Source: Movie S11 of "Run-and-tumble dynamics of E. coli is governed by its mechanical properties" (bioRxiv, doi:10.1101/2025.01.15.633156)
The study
The authors build a computer model of an E. coli cell with several helical flagella in fluid, vary properties such as body shape, flagellar stiffness and flagella arrangement, and compare its swimming with films of real bacteria.

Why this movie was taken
It is the experimental example paired with a simulation whose flagella are attached at random points over the whole body. One live, freely swimming bacterium is filmed, probably strain AD62 (wild-type-like motility; strain not stated for this movie). Green is GFP in the cell body; red is Alexa 647 dye on the flagella. Two simultaneously recorded colour images are superimposed in a single panel. A 3D tracking stage keeps the cell in view and in focus, so its position in the frame does not show distance travelled. Epifluorescence, 63x objective, 80 frames per second; printed clock from 0 to 1.5625 s. No scale is given.

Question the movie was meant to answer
How are the flagella arranged around the body over time, and how does the body's orientation behave alongside them?

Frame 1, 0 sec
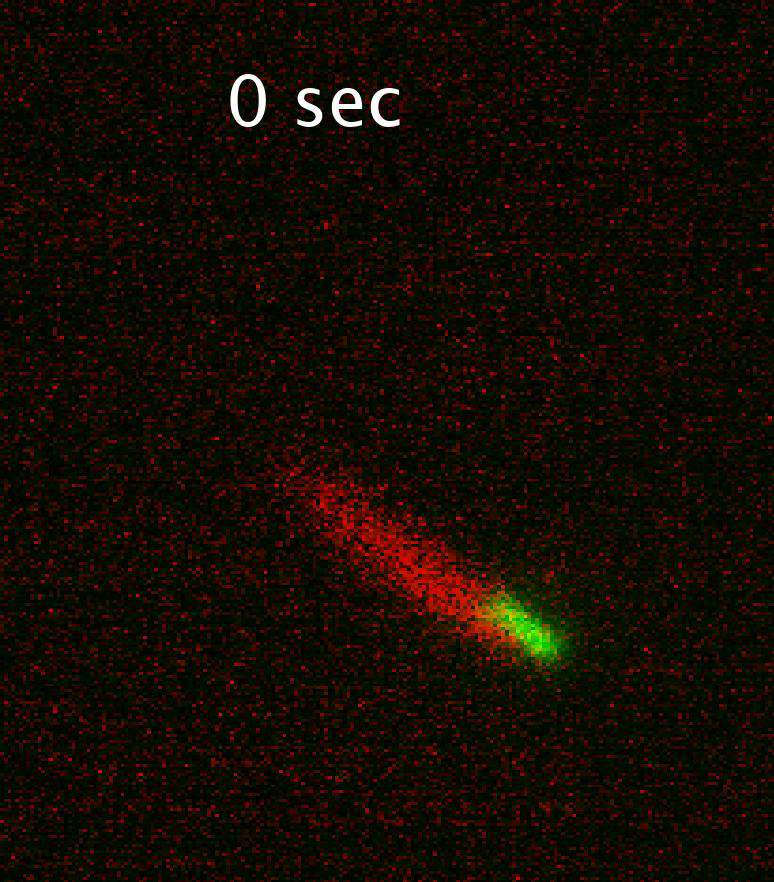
This is a single E. coli, a rod-shaped cell carrying several helical flagella. Each filament is joined by a flexible hook to a rotary motor in the cell envelope, driven by ion flow. From other work, when the motors turn counterclockwise the filaments wrap into one bundle that pushes the cell forward, while the body counter-rotates to balance the torque. If the bundle's thrust is off the body's long axis, the body wobbles. Clockwise switching of one or more motors can loosen the bundle and cause a tumble. The experiment asks how the flagella gather around the body, and how steadily the body points as they do, for comparison with a model whose filaments are anchored at random sites.

The cell now appears to be in a run-like, bundled state. Alexa 647-labelled flagella form one tapering tail, over twice the length of the GFP-filled body, with no stray filament resolved. The flagellar signal also continues along one flank of the body's rear, so some filaments probably arise from the sides and sweep backward. Body and bundle are nearly collinear, with at most a slight tilt. Individual helices are not resolved, probably because the bundle turns about once or more per exposure. The cell presumably swims body-first, but one tracked frame cannot show this.

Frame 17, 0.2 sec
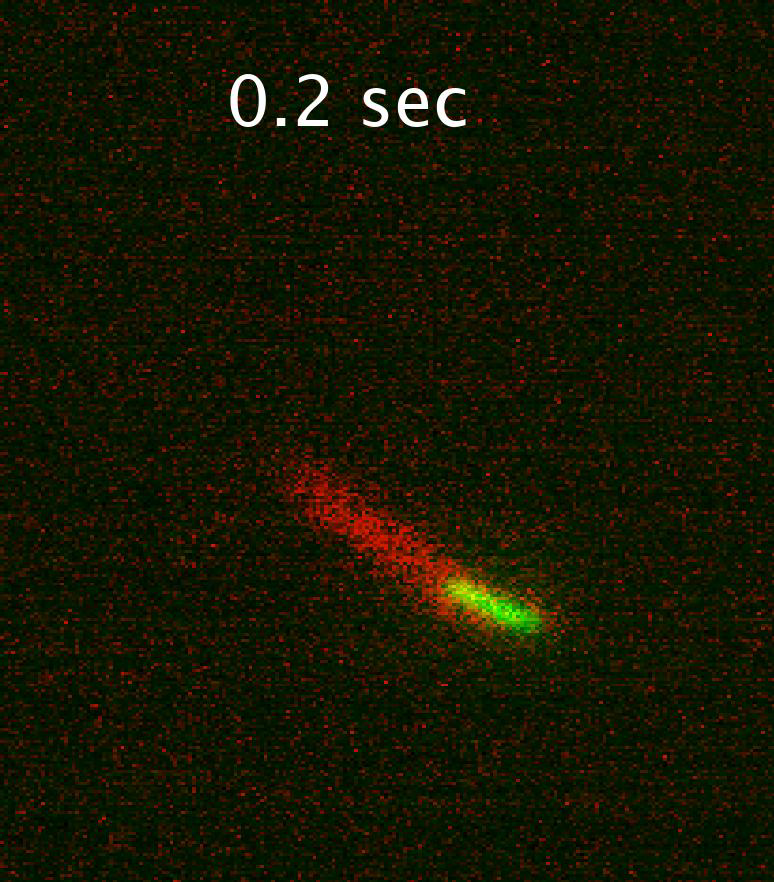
The cell keeps running on one bundle, but its body wobbles strongly. The GFP-filled body swings back and forth across the bundle axis by roughly 20–30°, crossing it seven times in 0.2 s. It first returns to the same side about every 40 ms, then after about 75 ms. Meanwhile, the Alexa 647-labelled bundle swings by only a few degrees, about a quarter of a cycle out of step with the body, and the bend where they meet repeatedly reverses. The near-collinear posture noted at 0 s was therefore one passing phase of this wobble.

The repeated return argues against a tumble, and no filament visibly leaves the bundle. The likely cause is that off-axis thrust tilts the body while it counter-rotates, making it trace a cone that appears as side-to-side swinging in projection. Changes in the body's apparent length fit tilting in depth, and the out-of-step bundle fits turning in three dimensions better than flat rocking. Flexible hooks probably form the hinge. Flagellar signal still overlaps the rear body and its flanks, consistent with side-anchored filaments, though their anchor sites remain unresolved.

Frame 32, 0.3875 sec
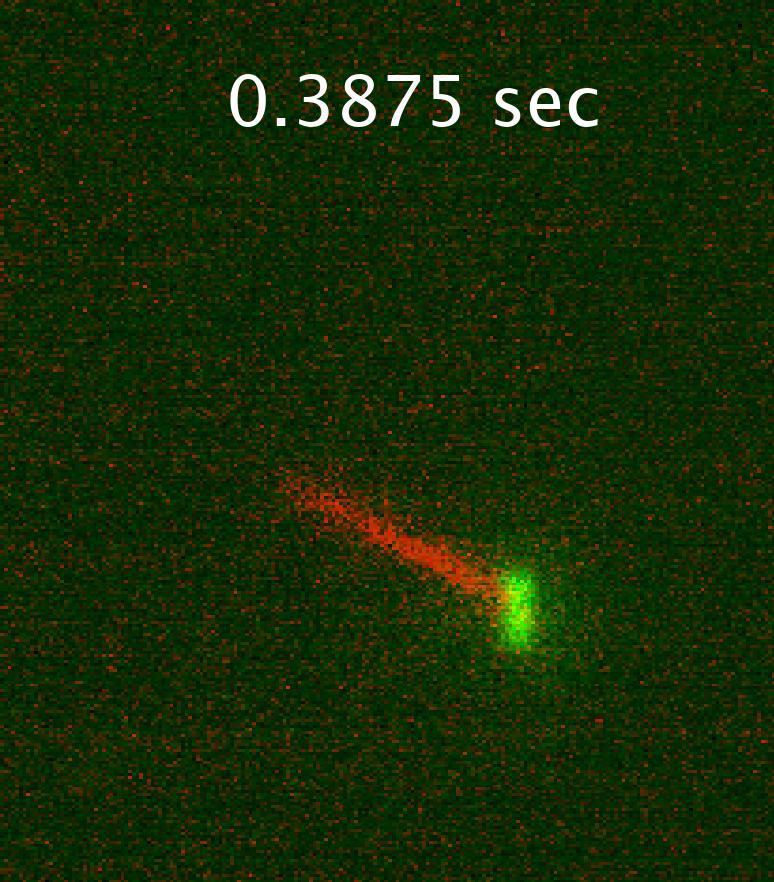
The cell's wobble grows sharply while its flagella stay gathered in one bundle. The GFP-filled body first swings within about 30°, then through nearly 50° by 0.3 s. It returns past the bundle axis by 0.35 s and then swings to lie steeply across it, about 60° off. Each return to the same side takes about 60–90 ms. The Alexa 647-labelled bundle shifts only about 10–15°, so most of the bending is where it joins the body, presumably through flexible hooks and filament bases.

Until 0.25 s a faint flagellar signal also extends just past the body's leading pole. Around 0.26 s the bundle runs along the body's flank almost to its front, and now it meets the body near one end, from the side. This strengthens the case for side-anchored filaments, some perhaps far forward, pushing off-axis, although overlap in depth could mimic it. As the body rolls, such thrust would probably tip it to alternating sides in projection. The shorter, broader body now suggests tilt out of focus or motion blur. No filament visibly splays from the bundle, so this still looks like wobbling, but one motor reversing inside the bundle cannot be excluded.

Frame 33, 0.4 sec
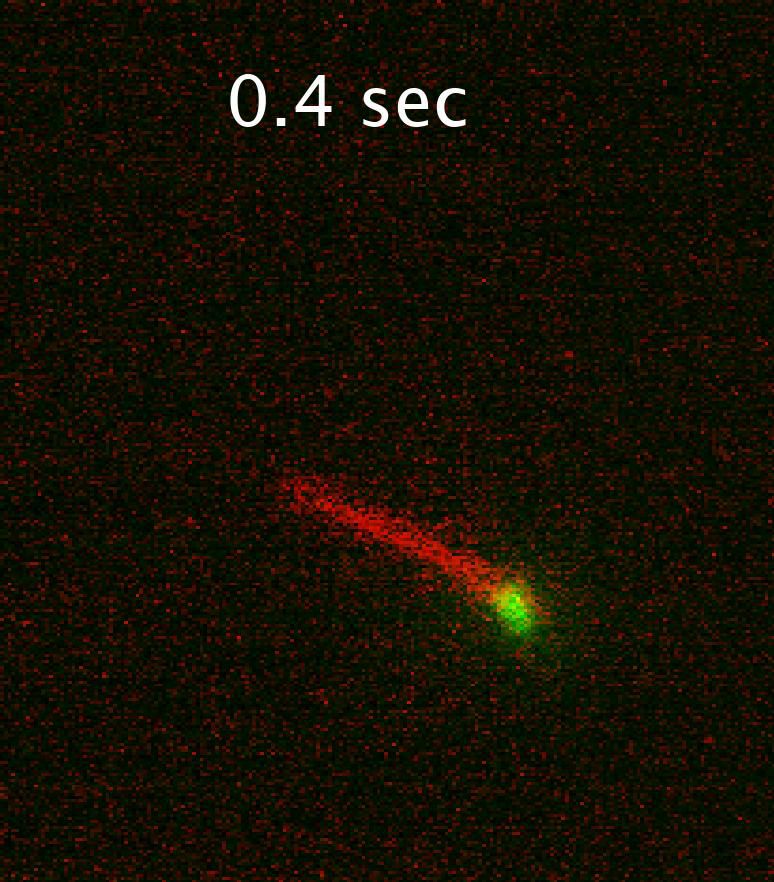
The cell's body is already swinging back from its steep crosswise tilt while its flagella hold their course. In 12.5 ms, the angle between the GFP-filled body and the bundle falls from about 60° to 35°. The Alexa 647-labelled bundle stays straight and turns by no more than a few degrees, still joining the body at its rear end.

The body also looks about 40% shorter and more compact, so it has probably rotated partly toward or away from the viewer rather than simply swinging back in the image plane. It brightens against its background as it shortens, as a rod seen nearer end-on should. In other work, E. coli bodies counter-rotate at about 10 turns per second when held in an optical trap [PMC3917375], and probably faster when free, making this interval roughly an eighth to a quarter of a turn, which suits a body tracing a cone around the thrust axis. The quick return with an intact bundle weakens, but does not exclude, the motor-reversal alternative.

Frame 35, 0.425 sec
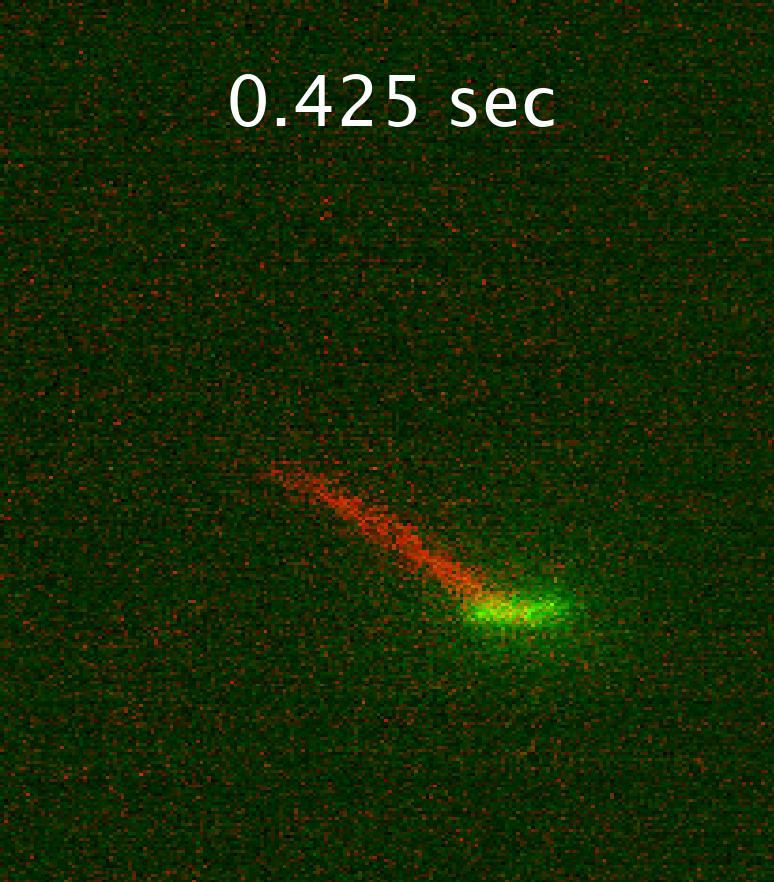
The cell completes the swing through the bundle axis, so its body now leans about 30° to the opposite side while the flagella keep driving as one bundle. Nearly all of this roughly 60° turn of the GFP-filled body happens in the first 12.5 ms. In the next 12.5 ms its projected angle changes only slightly, but the body becomes clearly longer. That fits a body tracing a cone, first sweeping across the axis and then rotating back toward the image plane.

The Alexa 647-labelled bundle stays straight and turns only a few degrees, and no filament splays. It meets the body just ahead of the rear pole, with flagellar signal overlapping the rear half, as side-anchored filaments would produce. Going from one side to the other in about 40 ms suggests a wobble of very roughly 13 per second, matching the 60–90 ms returns since 0.1 s. This further favours wobbling over motor reversal.

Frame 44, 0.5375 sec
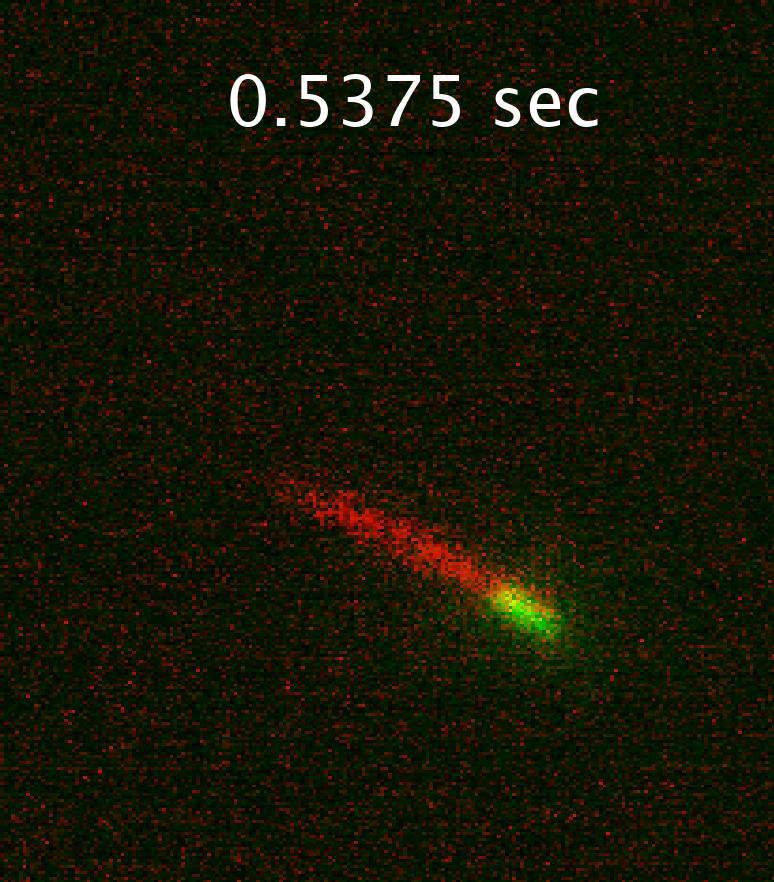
The cell keeps running on one bundle, but its wobble becomes smaller and faster. The GFP-filled body leans about 30° to one side, crosses to about 15° on the other by 0.45 s and is back on the first side only 12.5 ms later. It then passes near-collinear postures, leans about 20° across at 0.4875 and 0.525 s, and ends within about 10° of the bundle axis. The Alexa 647-labelled bundle turns by under about 10° and no filament splays, so motor reversal looks still less likely.

The body now comes back to the same side about every 40 ms, roughly 25 times per second, about twice the rate since 0.1 s, although so few frames per cycle leave this uncertain. In simulations of many-flagellated bacteria, wobble frequency falls as wobble angle grows [PMC7940165], so the faster rate may go with the narrower cone. The wobble probably tracks body roll. Its varying size may reflect filaments shifting how they gather around the body. Flagellar signal now runs along one flank toward the front, again fitting side-anchored filaments.

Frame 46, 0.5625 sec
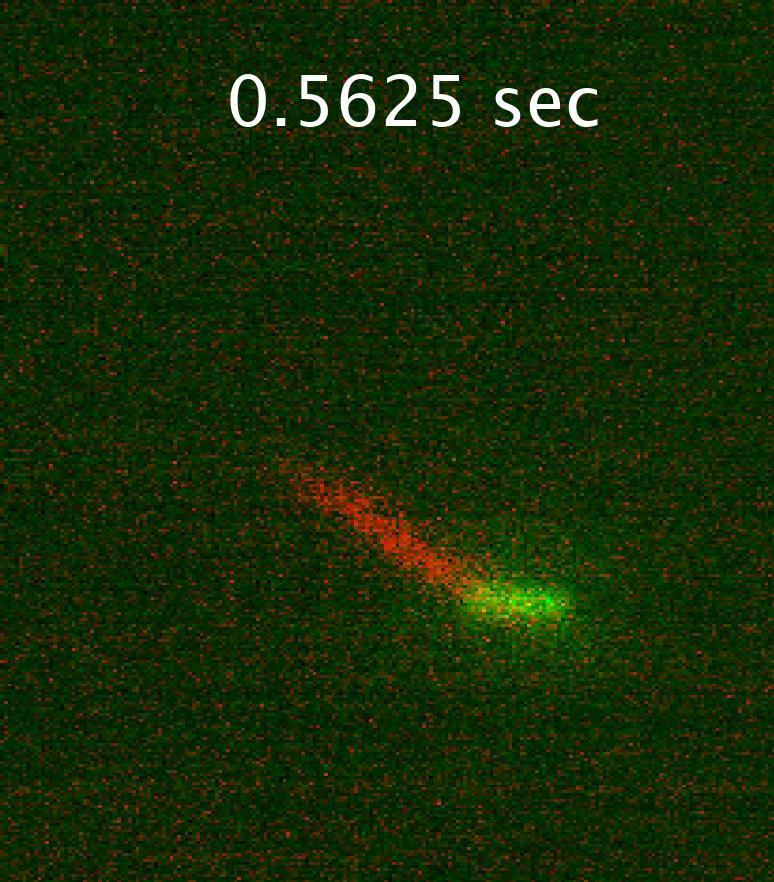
The cell swings back into a wider wobble while its flagella keep working as one bundle. The GFP-filled body goes from nearly collinear to about 20–25° off the bundle axis in the first 12.5 ms. It then barely turns, while the Alexa 647-labelled bundle leans a few degrees further the other way, opening the bend to nearly 30°. The smaller wobble noted at 0.5375 s was therefore brief, or just the body crossing the axis.

This fast-then-slow swing repeats the pattern after 0.4 s and fits a body tracing a cone that is near its sideways limit. The body also looks longer, as if rotating into the image plane, although brighter GFP scaling may contribute. The opposite lean of body and bundle suits a freely swimming cell, in which the two parts must balance each other's torques through the hooks.

At 0.55 s the bundle meets the body just ahead of its rear pole, with flagellar signal along the flank, again fitting side-anchored filaments. No filament splays.

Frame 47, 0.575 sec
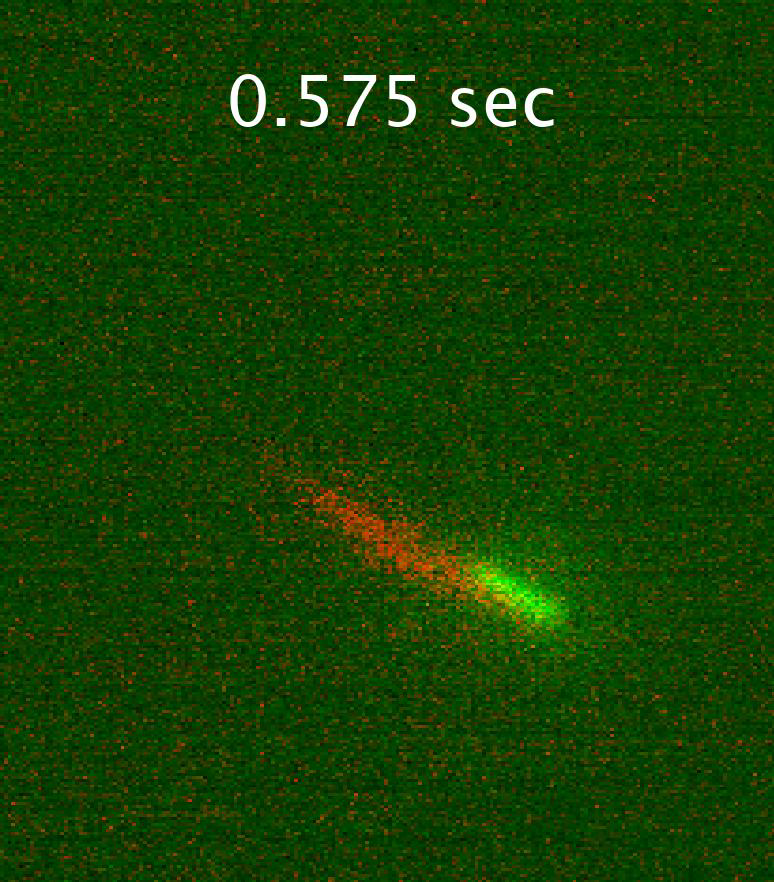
The cell's body swings back from its sideways limit and lines up with the flagella, which still drive as one bundle. The GFP-filled body turns about 20–25° in 12.5 ms, closing a bend of nearly 30° to within a few degrees. After the slow phase just before, this is the fast part of the cycle, as expected for a body tracing a cone and crossing the thrust axis in projection. The body stays long, so it probably lies close to the image plane, although brighter GFP scaling may help.

The Alexa 647-labelled bundle keeps its overall direction but is no longer quite straight. Its stretch nearest the body runs at a shallower angle than its outer part, and its middle looks broader and fainter. The filament bases may be flexing as the body swings, or the bundle's helical shape may be partly showing. Slight loosening is possible, but no filament separates, so a tumble is not indicated. Flagellar signal still overlaps the rear of the body along one flank.

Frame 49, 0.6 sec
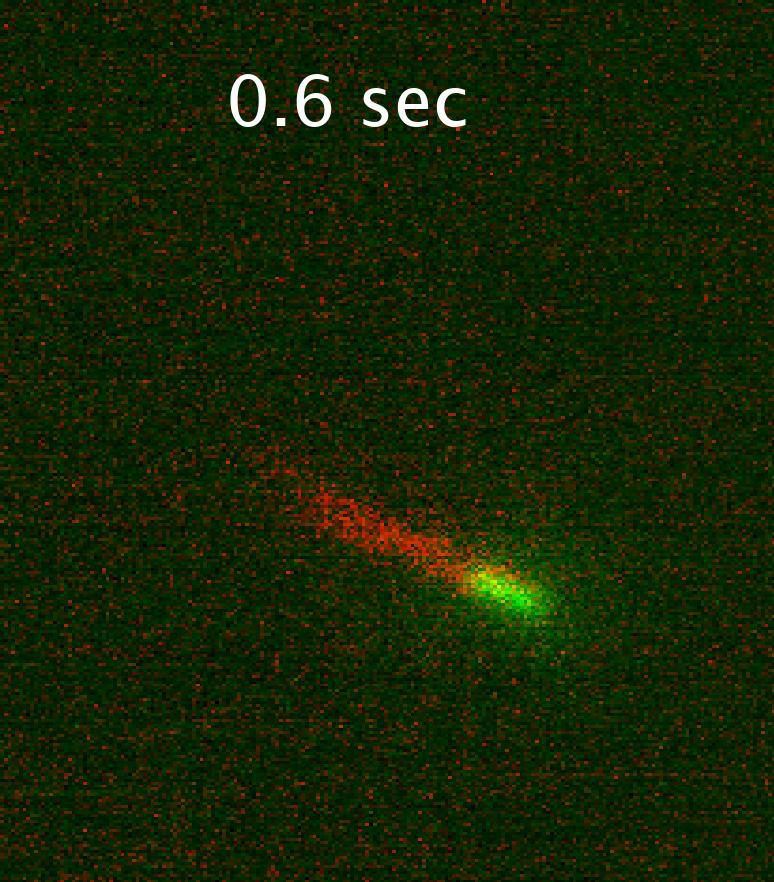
The cell's body makes one more swing out and back while its flagella keep working as one bundle. The GFP-filled body tips about 15° in the first 12.5 ms, opening a bend of roughly 20° with the bundle, then turns back about 20° and ends nearly collinear. An excursion lasting about 25 ms suits half of the roughly 40 ms cycle estimated earlier.

The Alexa 647-labelled bundle flexes during the swing: the stretch nearest the body bends further from the outer part, then the whole bundle straightens as the body realigns. This recovery weakens the loosening considered at 0.575 s. It fits reversible bending of filament bases, or a passing view of the helical shape. No filament separates.

Flagellar signal now covers the rear half of the body and seems to favour the opposite flank from 0.575 s. Side-anchored filaments carried around by body roll could produce that shift, although dimmer GFP scaling also makes the overlap easier to see.

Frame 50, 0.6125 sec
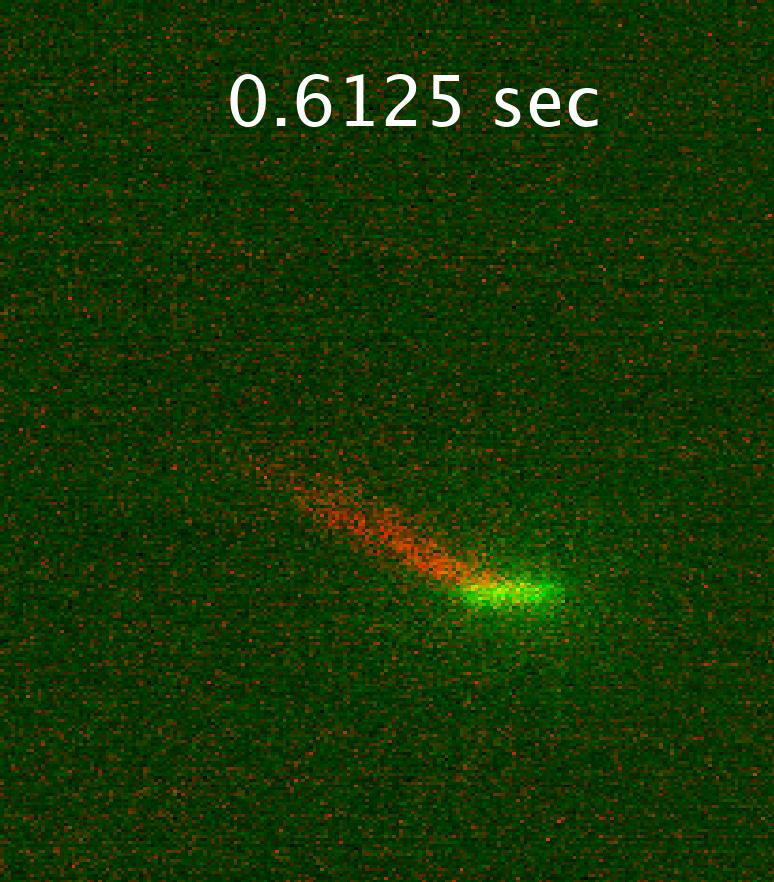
The cell's body swings out again from its brief alignment while the flagella keep working as one bundle. The GFP-filled body turns about 25° in 12.5 ms, reopening a bend of nearly 30°. The Alexa 647-labelled bundle stays straight and turns by only a few degrees. The near-collinear posture at 0.6 s was therefore another crossing of the thrust axis, not a settling of the wobble. The last outward tip came 25 ms earlier, roughly half the estimated 40 ms cycle, although the coarse sampling makes this only a loose check.

The bundle now joins one flank just ahead of the rear pole, which projects slightly past the junction. This fits filaments arising from the side and pushing off-axis through flexible hooks, although overlap in depth could look similar. With the bundle straight again and no filament separating, the loosening considered at 0.575 s has not developed into a tumble.

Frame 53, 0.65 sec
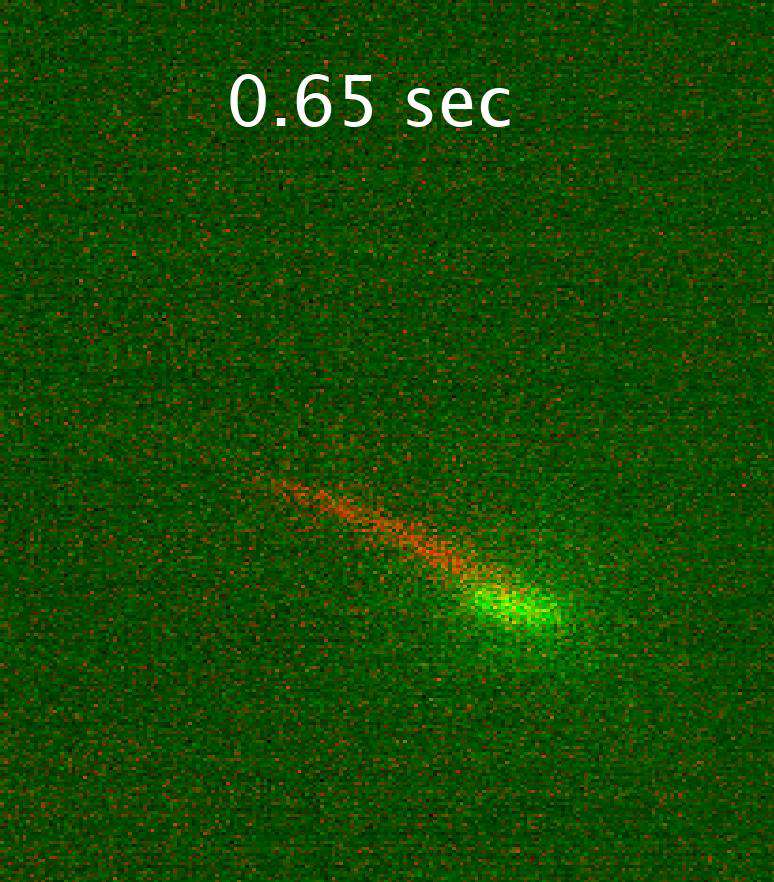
The cell completes another swing across the thrust axis and back again, while its flagella keep driving as one bundle. The GFP-filled body turns about 30° in the first 12.5 ms to become nearly collinear, then another 10° more slowly, leaning 15–20° to the opposite side and looking shorter. It then turns back about 30°, crosses the axis and ends leaning slightly over 10° to its first side. Fast turning near the axis, slower turning near the limit and return to the first side within about 40 ms again fit a body tracing a cone.

The Alexa 647-labelled bundle shifts only a few degrees, ending slightly curved toward the body, and no filament separates. Its junction, however, changes sides: flagellar signal runs along one flank of the rear body at the start, the opposite flank at 0.625 s, and the first flank again by the end. Body roll carrying side-anchored filaments around the axis would probably produce this alternation, supporting the explanation offered at 0.6 s, although overlap in depth still hides the anchor sites.

